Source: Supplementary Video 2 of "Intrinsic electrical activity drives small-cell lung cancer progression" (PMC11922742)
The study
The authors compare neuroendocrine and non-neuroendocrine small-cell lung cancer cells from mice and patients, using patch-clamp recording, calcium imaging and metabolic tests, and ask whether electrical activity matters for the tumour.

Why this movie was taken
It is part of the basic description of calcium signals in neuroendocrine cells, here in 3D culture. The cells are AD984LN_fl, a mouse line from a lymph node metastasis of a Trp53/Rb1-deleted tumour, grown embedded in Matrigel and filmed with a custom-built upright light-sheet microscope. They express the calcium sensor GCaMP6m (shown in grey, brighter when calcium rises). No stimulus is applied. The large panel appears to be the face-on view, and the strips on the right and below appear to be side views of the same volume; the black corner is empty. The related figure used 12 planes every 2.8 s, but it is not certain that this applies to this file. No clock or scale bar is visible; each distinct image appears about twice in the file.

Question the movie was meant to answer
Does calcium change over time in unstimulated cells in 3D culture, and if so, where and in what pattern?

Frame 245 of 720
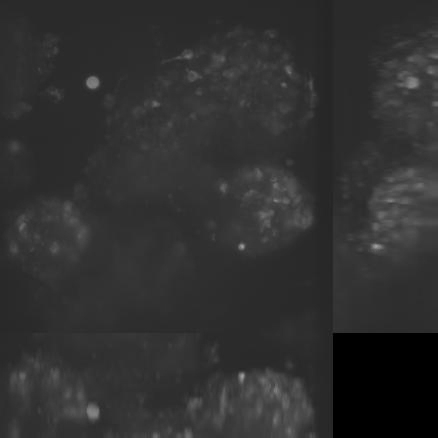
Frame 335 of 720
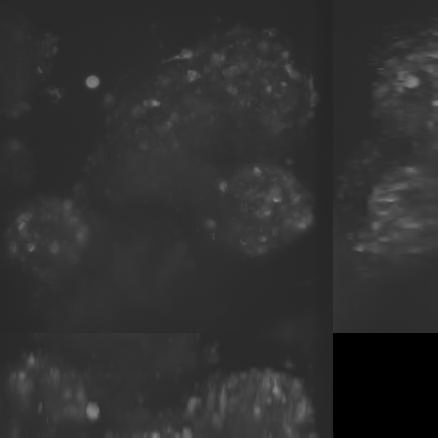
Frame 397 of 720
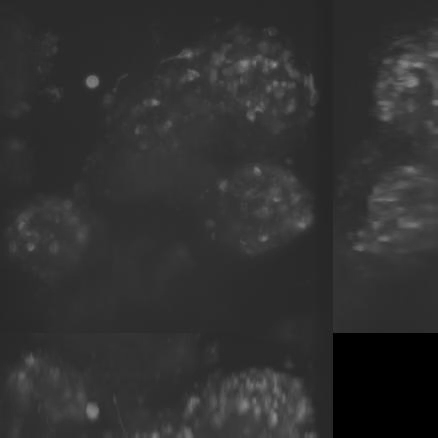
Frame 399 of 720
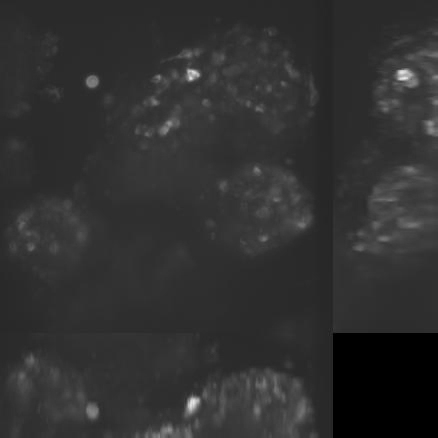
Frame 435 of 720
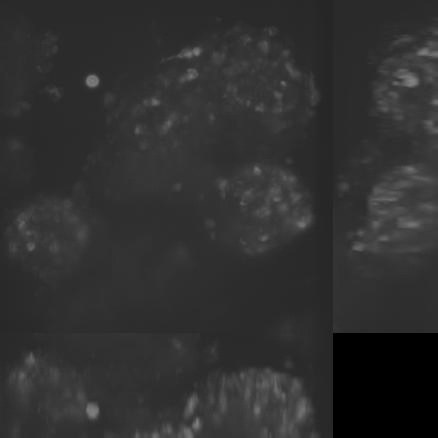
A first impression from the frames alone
Strong colony-scale calcium rises come as a bout of near-evenly spaced events between long silences. Seen: the strong rises fall at 25, 243, 437, 453, 471-473 and 633-635. The gaps are about 200 frames, then 16 and 18 frames, then 160. Each rise clears within about two distinct images, and membership changes (core plus inner part at 437, core plus far side at 453, lower margin then cap at 471-473). Inference: the colony may enter a transient excitable state with a recovery time of about eight distinct images, like network bursting, instead of firing at random. Only one tight cluster is seen, so chance clustering is possible.

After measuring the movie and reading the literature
Three tumour-colony calcium flashes cluster, possibly by chance
One lung-cancer colony made six large spontaneous calcium flashes, three of them close together, but six events are too few to show a true bout, and the three clustered flashes lit different, partly overlapping parts of the colony.

The deciding tests come first: hours of recording, single-cell intervals and drug block cannot be run on this movie, so cause and mechanism are untested, and everything below concerns one colony.

The large calcium rises are real. With a region holding the whole colony, brightening covers thousands of pixels at frames 25, 243, 437, 453, 471-473 and 633-635 and is nearly gone one or two sampled images later. The bead is steady, and the lower-left colony, bead and background have no events. The one optical fault, at 563, lies outside the cluster. Gaps are 109, 97, 8, 9.5 and 80.5 sampled images, much as the reader said; weaker events at 17, 271 and 447 make the silences less absolute.

The timing does not establish a bout. Three of six events cluster, once. Six randomly placed events give so tight a triplet in 7% of runs; with three active regions to choose from, some region reaches that level in 20%. The overall interval spread is ordinary. Against this reading, a triplet with near-equal gaps has a chance of only 1.7%, but that feature was chosen after looking, and near-equality alone follows in 22% of tight triplets. The spread test has 56% power, so a bout is unproven, not disproved. Small local activity is not raised during the cluster.

The spatial pattern argues against one colony recovering every eight images. All three cluster flashes have a look-alike elsewhere: 437 with 633-635, 453 with 243, and 471 with 25. These three matches hold in all three views and after correcting for resting brightness, though the pairs were picked after looking. Of 80 responding blocks, 45 fire in one cluster flash, 27 in two and 8 in all three. The separation is incomplete: seen from one side, 437 also resembles 25 and 471, and from the other it resembles 453.

A refractory mosaic, as in retinal-wave models, is tempting but weak. Only 453 and 471 clearly exclude each other; 437 and 453 overlap as randomly rotated maps would, and 453 and 473 share the cap more than expected. Projection through depth limits all of this.

Other movies cannot settle it: none of the three measured shows such flashes, and none is 3D. The paper reports spontaneous large waves and plots one in another tumouroid (Extended Data Fig. 2n,o), without interval or territory analysis that I found. Best reading, about 65%: sparse spontaneous waves with overlapping, sometimes recurring territories, and a chance run of three.

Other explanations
(1) Transient excitable state with an eight-image recovery time (about 15%). For: 3 of 6 events within 18 images, near-equal gaps. Against: 1 cluster only; local activity not raised; of 80 responding blocks 45 fire in one flash, 27 in two, 8 in all three, so for most blocks the short gap is not a recovery time; but 35 of 80 do refire, mostly in the upper-left and cap, so quick refiring is possible there. (2) Refractory mosaic, each wave leaving territory for the next (about 10%, lowered after). For: 453 vs 471 nearly exclusive (2 shared px vs 173 expected; below all 300 rotations); 437 vs 453 XZ r=-0.42. Against: 437 vs 453 in XY (r=-0.17) is ordinary under rotation (P=0.37) and positive in YZ (0.50); 453 and 473 overlap more than expected (1263 vs 804 px). So 1 of 3 successive pairs is clearly exclusive, and fixed anatomy could do that. (3) Unseen medium or temperature disturbance (about 8%): cannot be tested; no simultaneous burst in the other regions. Stage, focus or splice artefact (about 2%): bead steady, shapes local. (4) Separate question, not exclusive with the above: 471-473 as one travelling wave or two; no intermediate image exists. Centroid moves from the lower margin to the deep cap.

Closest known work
Nearest opened: PMC11922742 (source): same cells and movie; large spontaneous waves reported, but not their intervals or recurring territories. PMC2098868 (opened): model of retinal waves with random initiation and activity-dependent refractory periods; same kind of variable-territory wave, but neuronal, modelled, and non-repeating borders, whereas here 3 of 3 cluster flashes have a look-alike. Left as new: only the description of intervals and territories in one colony. Abstract only: PMC4256014 (cholinergic retinal waves, evolving refractory mosaic); PMC9299381 and PMC10826967 (coupled pituitary bursting); PMC6312409 (periodic waves in cochlear supporting cells). Hausmann 2023 (glioma autonomous rhythm) was seen only as cited in the review file. Searches found nothing closer in small-cell lung cancer, which is a limited search of open papers.

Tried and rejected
Regular firing of the upper-right region (CV 0.48) used ROIs about 30 px too low; corrected, CV 0.53, only mildly regular and threshold-dependent, so not claimed. A check failed. Bead tracking in a check used a wrong box (NaN) and was redone; tissue registration in a check showed no step >0.15 px in f381-519, but its box also touched the colony under study. The a check dF/F measure suppresses the sustained carbachol response and was not used as positive control. Strict refractory tiling rejected by the 453/473 overlap and, for 437/453, by the rotation null and YZ view. No conversion to seconds is claimed: at 2.8 s per volume the short gaps would be about 22-27 s, but the file rate is unknown.

